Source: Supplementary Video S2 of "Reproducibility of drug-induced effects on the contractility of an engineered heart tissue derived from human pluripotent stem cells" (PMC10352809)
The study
The authors make engineered heart tissues (EHTs), three-dimensional tissues of human stem-cell-derived cardiomyocytes in a fibrin-based matrix held between two deflectable microposts. They measure contraction by video, set quality control criteria and test compounds with known cardiac effects.

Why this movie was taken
It is part of the early quality control, in which tissues are checked in the first days after fabrication. It shows one EHT made from commercial iCell Cardiomyocytes2 (about 1.1 million cells loaded per tissue), kept in EHT medium with no test drug mentioned, and filmed with the EHT measuring system 24 hours after the tissue was made. Single greyscale view; no fluorescent marker is described. 640 by 480 pixels, 999 frames, of which about half are distinct. The frame interval is not stated and no clock is printed. Scale bar 1 mm.

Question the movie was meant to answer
One day after fabrication, does the tissue show contractile movement, and if so, where and with what pattern across the tissue?

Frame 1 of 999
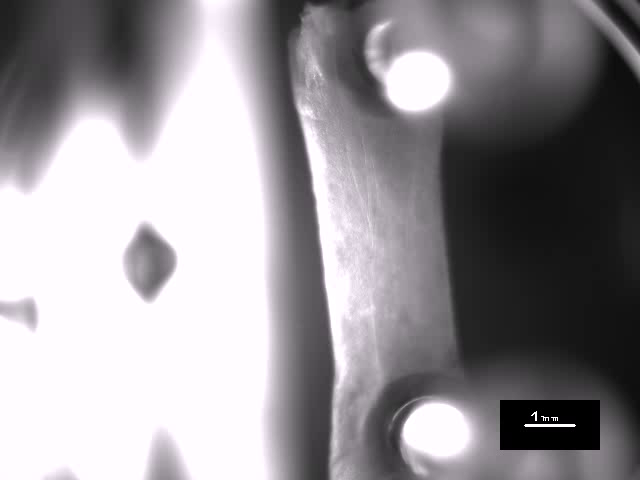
This engineered heart tissue is a strip of about 1.1 million human iPSC-derived cardiomyocytes in a fibrin-based matrix, looped around two flexible posts that stand in for the load a heart muscle works against. In such tissues, an action potential opens L-type calcium channels, calcium released from the sarcoplasmic reticulum lets myosin pull on actin, and sarcomeres shorten until calcium is pumped away. Gap junctions pass excitation between cells. If enough cells are coupled and aligned, their force adds up and bends the posts inward; otherwise, only local patches twitch. The movie asks which of these the tissue manages 24 hours after casting.

The cells have probably only begun to spread and remodel the fibrin. The strip is still about 2.5 mm wide, with nearly straight sides and little waist between posts roughly 7 mm apart, suggesting that compaction is at an early stage. Faint lengthwise streaks, clearest toward the upper post, suggest matrix or cells under tension along the post axis, although casting folds could look similar. Uneven texture hints at patchy cell density, but side lighting also contributes. No individual cells or sarcomeres are resolved, and one still frame cannot tell whether the tissue is beating; it sets the reference position.

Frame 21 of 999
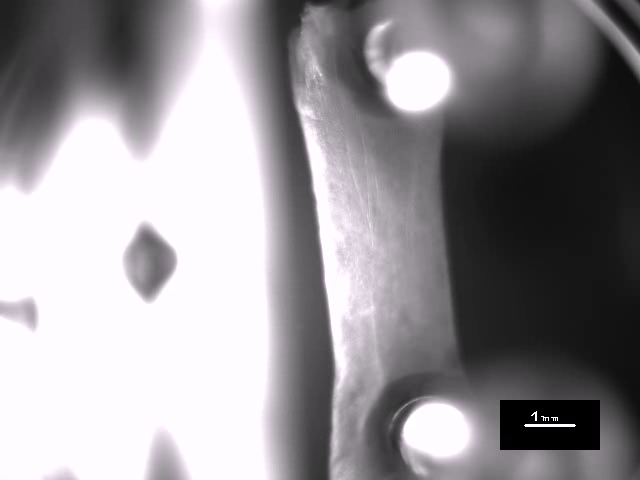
The tissue shows no resolvable contraction over this stretch. Both posts keep their positions, the strip keeps its width and straight sides, and no patch of its surface clearly shortens and relaxes. The cardiomyocytes are therefore either between beats or twitching too weakly and too locally to move the matrix at this magnification. The frame interval is unknown, so the stretch may be shorter than one spontaneous beat cycle, and it cannot show that the cells are electrically silent.

The lengthwise streaks near the upper post look slightly crisper in places, but they stay where they were. The difference is no bigger than compression flicker, so I would not read it as a twitch. Their persistence fits stable matrix strands or folds under steady tension rather than a passing contraction. One day after casting, weak coupling between cells and soft, barely remodelled fibrin could limit how much force reaches the posts, but this stretch cannot test that.

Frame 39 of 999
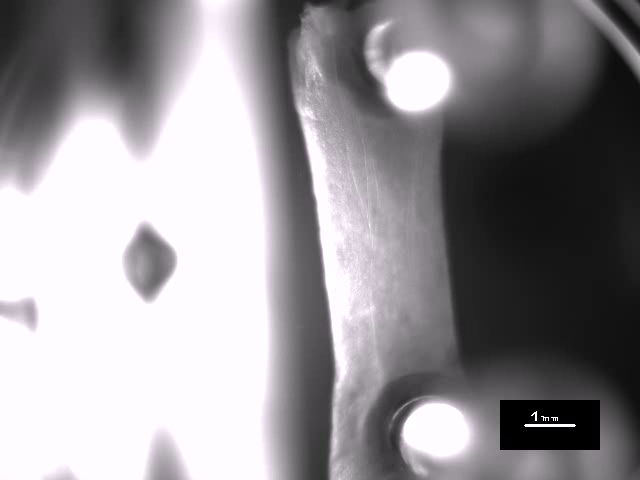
The tissue now contracts: a weak spontaneous beat starts within this stretch, passes half of its final size near frame 31 and is at its peak at frame 39. The cardiomyocytes shorten the strip along the post axis, so the matrix beside the upper post moves toward the lower post by about 7 µm, and the matrix beside the lower post moves the other way by about 13 µm. The bright free edge draws inward by roughly 10 to 15 µm at mid-strip. These shifts are less than the width of a cell, which is why the outline, the streaks and the crosswise mark look fixed by eye. Fixed structures outside the tissue do not share them, so stage shake or flicker is a poor explanation.

Some force already reaches the load. The rims of the two posts approach each other by about 9 µm in total, a very small deflection over a span of 7 mm. Enough cells must therefore shorten at nearly the same time to strain the soft fibrin, although this stretch cannot tell whether one electrical signal triggered them.

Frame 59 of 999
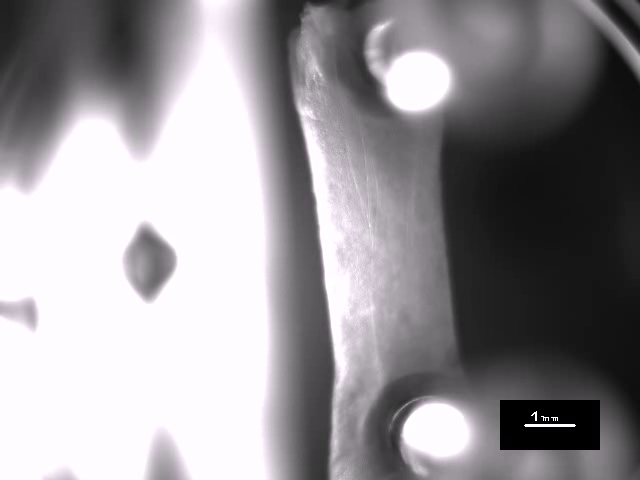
The tissue relaxes over this stretch. From the peak at frame 39 the cardiomyocytes let go, so the shortening has halved by about frame 53, and only about a fifth of it remains at frame 59. The two ends of the strip move back toward their posts, the free edge moves outward again, and the post rims return toward their resting spacing.

The movement stays above half of its peak for a little over 20 frames, and the return is slower than the onset. That asymmetry fits a cardiac twitch, in which sarcomeres shorten quickly once calcium is released and lengthen again more slowly as calcium is pumped away; the posts and the stretched matrix probably help by recoiling. Calcium itself is not reported here.

The changes in surface grain and streak sharpness are mostly compression and add nothing to this. The evidence is the coherent return of the tissue and post rims, which structures outside the tissue do not share.

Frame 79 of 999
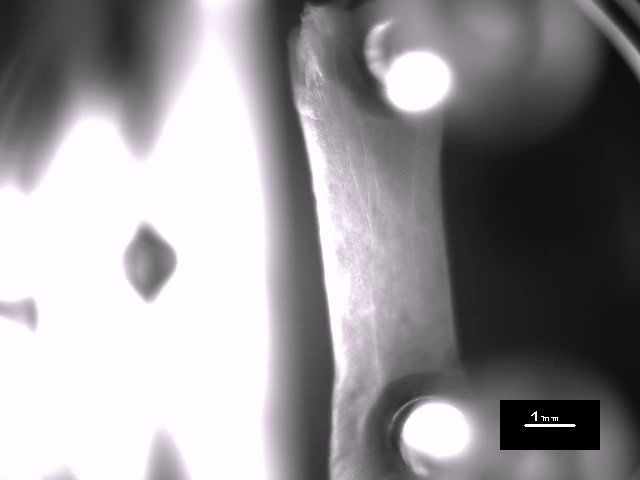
The tissue finishes relaxing and rests between beats. The last fraction of the earlier shortening disappears, and by frame 79 the cardiomyocytes have let both ends of the strip and both post rims return to their resting positions. Around the upper post the lengthwise streaks then hold still, and their changes in sharpness come without displacement.

The return to the starting position suggests that the matrix behaved elastically on this scale: the twitch left no measurable lasting shortening or sideways shift. The quiet interval is the diastolic part of the cycle, when the cells are probably repolarised and refilling their calcium stores before the next excitation, although neither is measured here. No separate local twitching stands out in this pause. Movements of a micrometre or so, or small patches twitching out of step, would be lost among the small frame-to-frame shifts of the image.

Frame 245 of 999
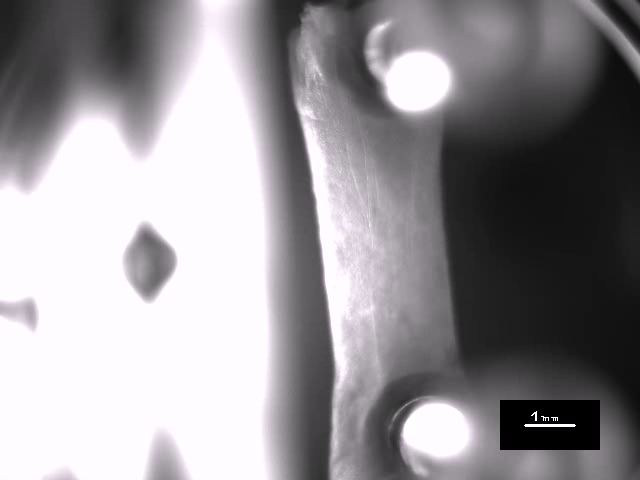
The tissue beats twice more in this stretch, peaking near frames 115 and 195, and is at rest at frame 245. Each time the cardiomyocytes draw the two ends of the strip toward each other and pull the bright free edge inward, then relax fully. The starts fall 76 and 80 frames apart, counting from the first beat, and the size hardly varies, which looks like a regular spontaneous rhythm rather than scattered twitching.

The shortening is unevenly spread. The matrix from the upper post down to mid-strip shifts almost as one block, with little change in its own length, while the part approaching the lower post shortens by somewhat under 1% along its bright side. The upper half is therefore largely carried along, either because its cells generate less force or because its matrix is stiffer.

The post rims come together by about 8 to 9 µm and return each time, with no lasting compaction. In another fibrin-based heart tissue, post-deflecting beats appeared only 5 to 10 days after casting (PMC3197640), so this day-one beat is early, though tiny.

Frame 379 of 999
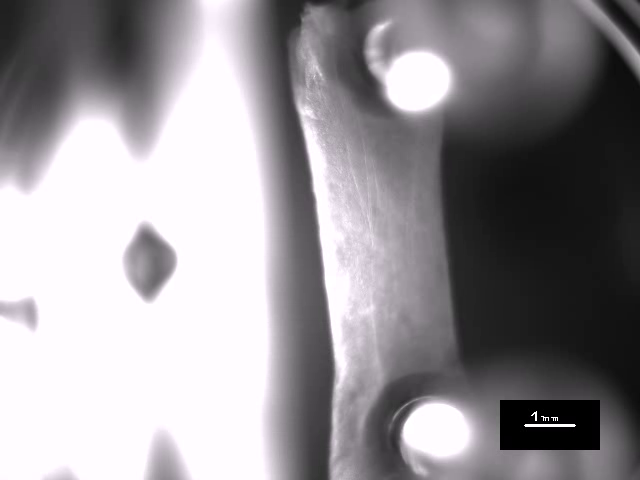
The tissue keeps its rhythm, with two further beats peaking near frames 267 and 345, and rests again at frame 379. The intervals stay within a few frames of those before, and the cardiomyocytes move the strip ends, the free edge and the post rims by about the same amounts. A stable interval together with a stable size suggests that much the same group of cells takes part each time, rather than a changing set of patches.

The movement is lopsided as well as lengthwise. The bright free edge is drawn inward by roughly 10 to 15 µm at mid-strip, while the far edge shifts only a few micrometres in the same direction. The strip therefore narrows slightly and bows toward its far side. Stronger contraction along one margin could do this, but so could a small tilt of the tissue on its posts; a single view cannot separate them.

The resting shape is unchanged between beats, so there is no sign of contracture or of progressive recruitment.

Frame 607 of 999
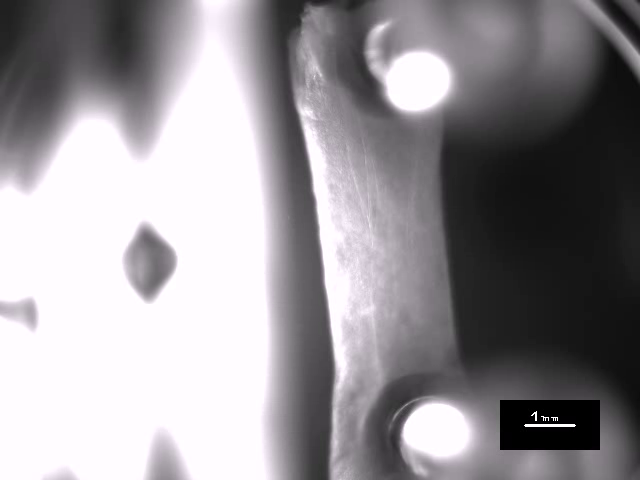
The tissue beats three more times, peaking near frames 425, 507 and 581, and frame 607 catches the very end of the last relaxation. The cardiomyocytes repeat the same movement each time: the strip ends approach each other, the free edge draws in, and the posts yield by about 8 to 11 µm in total before everything recoils. The fading of the strand tips and surface grain is compression, but the strands themselves ride about 7 µm toward the lower post with each beat and return.

The ends, free edge and posts all follow one beat, starting within a few frames of one another. A shared trigger is the simplest explanation: a pacemaking group whose excitation spreads through early gap junctions. Mechanical pulling could also help entrain neighbours, and parts that move without contracting would follow passively.

Neither the size nor the interval shows a trend, so cells are not visibly recruiting one another during the recording. Strengthening of the beat is more likely to take days of sarcomere assembly and matrix compaction.

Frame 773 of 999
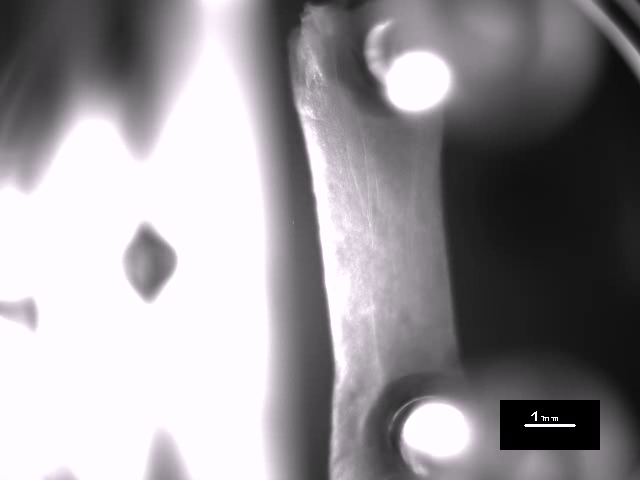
The tissue continues its regular beat, with contractions peaking near frames 659 and 739 and a resting state at frame 773. The cardiomyocytes again draw the strip ends together by a total of about 20 µm and deflect the posts by under 10 µm, then return everything to the same place. Beading of the strands and coarseness of the grain vary independently of this and are not signs of twitching.

A particle in the medium beside the strip creeps steadily toward the tissue and the lower post without an evident swing at either beat. This does not argue against beating, because the tissue edge moves only about 10 to 15 µm, and fluid at the particle's distance would move less than that. Drift or settling of the medium explains its path.

The unchanged size of successive beats fits a stable but weak contraction. Few cells shortening, incomplete sarcomeres and loss of force in soft fibrin could each keep it weak, and the movie does not separate them.

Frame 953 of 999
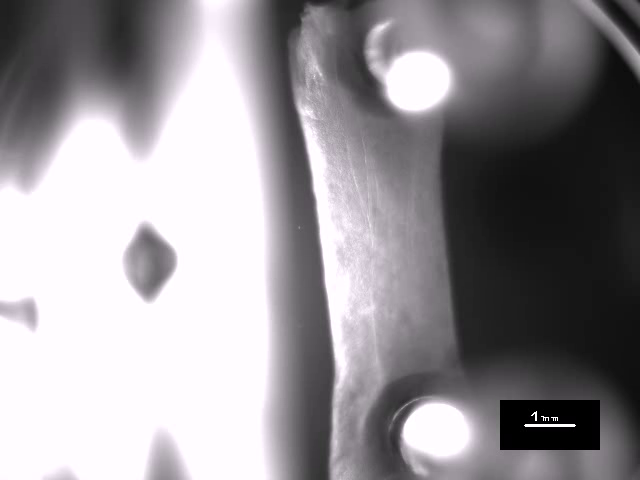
The tissue beats twice in this stretch, peaking near frames 821 and 893, and is relaxed at frame 953. The cardiomyocytes still draw both strip ends inward, most of the shortening still lies toward the lower post, and the post rims still approach each other by 8 to 9 µm before recoiling. The intervals, 80 and 78 frames, match the earlier ones, so the pacemaking cells have neither visibly sped up nor skipped a beat.

The particle beside the strip moves less than 0.2 mm toward the tissue and the lower post, with no clear swing at the beats. Slow drift of the medium explains that, and the strip moves too little for this to be a sensitive test of beating.

For the movie's question, this one-day-old tissue contracts rhythmically with a very small, uneven shortening. Small patches twitching to a different rhythm are not resolved but cannot be excluded. Calcium imaging would be needed to tell active shortening from passive carrying in the upper half.

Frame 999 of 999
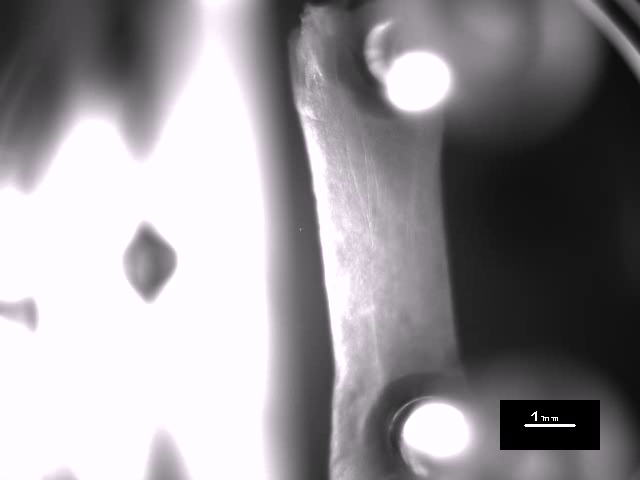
The tissue makes one last beat, peaking near frame 975, and is relaxed again at frame 999, in the same resting shape as at the start. The cardiomyocytes pull the strip ends together and the free edge inward to about the same extent as in earlier beats. The start comes 80 frames after the one before, so the rhythm holds to the end.

The particle beside the strip creeps on by a few hundredths of a millimetre in the same direction, without an obvious return swing, as expected for slow drift next to a tissue that moves by only about a hundredth of a millimetre.

The cells therefore generate force that strains the matrix and slightly loads the posts, but it is too small to see in any single frame. Incomplete sarcomeres, few recruited cells and soft, uncompacted fibrin could all explain the weakness. Widespread quiescence or cell death is not a good explanation for a tissue that beats this regularly, although quiet or damaged regions may exist, especially where the matrix is merely carried along.

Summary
This engineered heart tissue works by turning electrical excitation into calcium-triggered sarcomere shortening, transmitted through fibrin to two flexible posts. One day after casting it already beats, regularly but very weakly. Thirteen contractions peak near frames 39, 115, 195, 267, 345, 425, 507, 581, 659, 739, 821, 893 and 975. Each stays above half size for a little over 20 frames, with a faster onset than recovery.

In each beat the tissue beside the upper post moves about 7 µm toward the lower post, the tissue beside the lower post moves about 13 µm the other way, and the bright free edge draws in by roughly 10 to 15 µm at mid-strip. The post rims approach each other by about 8 to 11 µm and recoil. These shifts are too small to see in single frames, and structures outside the tissue do not share them. Between beats the strip returns to the same shape. Its nearly straight sides suggest little compaction so far.

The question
Yes, the tissue shows contractile movement, throughout the recording and along the whole strip. Beats start 72 to 82 frames apart, 78 on average, with none missed. Without a frame interval the rate is unknown.

The pattern is uneven. Most lengthwise shortening along the bright side, a little under 1%, lies from mid-strip toward the lower post, while the upper half is carried along almost as a block. Some force reaches both posts. In the same study's day-14 movie, a compacted, waisted strip swings the lower post rim inward far enough to see by eye.

The authors title this movie asynchronous beating. The uneven shortening fits a tissue whose parts do not contribute equally, but no second rhythm stood out. Regions start within a few frames of one another, a spread similar to that in the day-14 tissue, titled synchronous. Small patches twitching out of step, below this resolution, remain possible.

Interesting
The whole strip follows one steady rhythm after one day, whereas another fibrin-based heart tissue began post-deflecting beats at 5 to 10 days (PMC3197640). One pacemaking group may drive it through early gap junctions, or a single active region may pull the rest passively. I am confident of the rhythm and unsure of the coupling. Calcium or voltage imaging, with and without a gap-junction blocker, would separate these.

The upper half hardly shortens. Its cells may be fewer, quiet or less mature, or its lengthwise strands may make it stiffer. Confidence in the uneven movement is moderate, and low for the cause. Cell-density and α-actinin staining, with local stiffness measurements, would test it.

The bright free edge moves inward while the far edge shifts slightly in the same direction, so the strip bows as it narrows. A more active margin could do this, as could tilting on the posts. Confidence is low. Imaging from a second angle during beats would tell them apart.

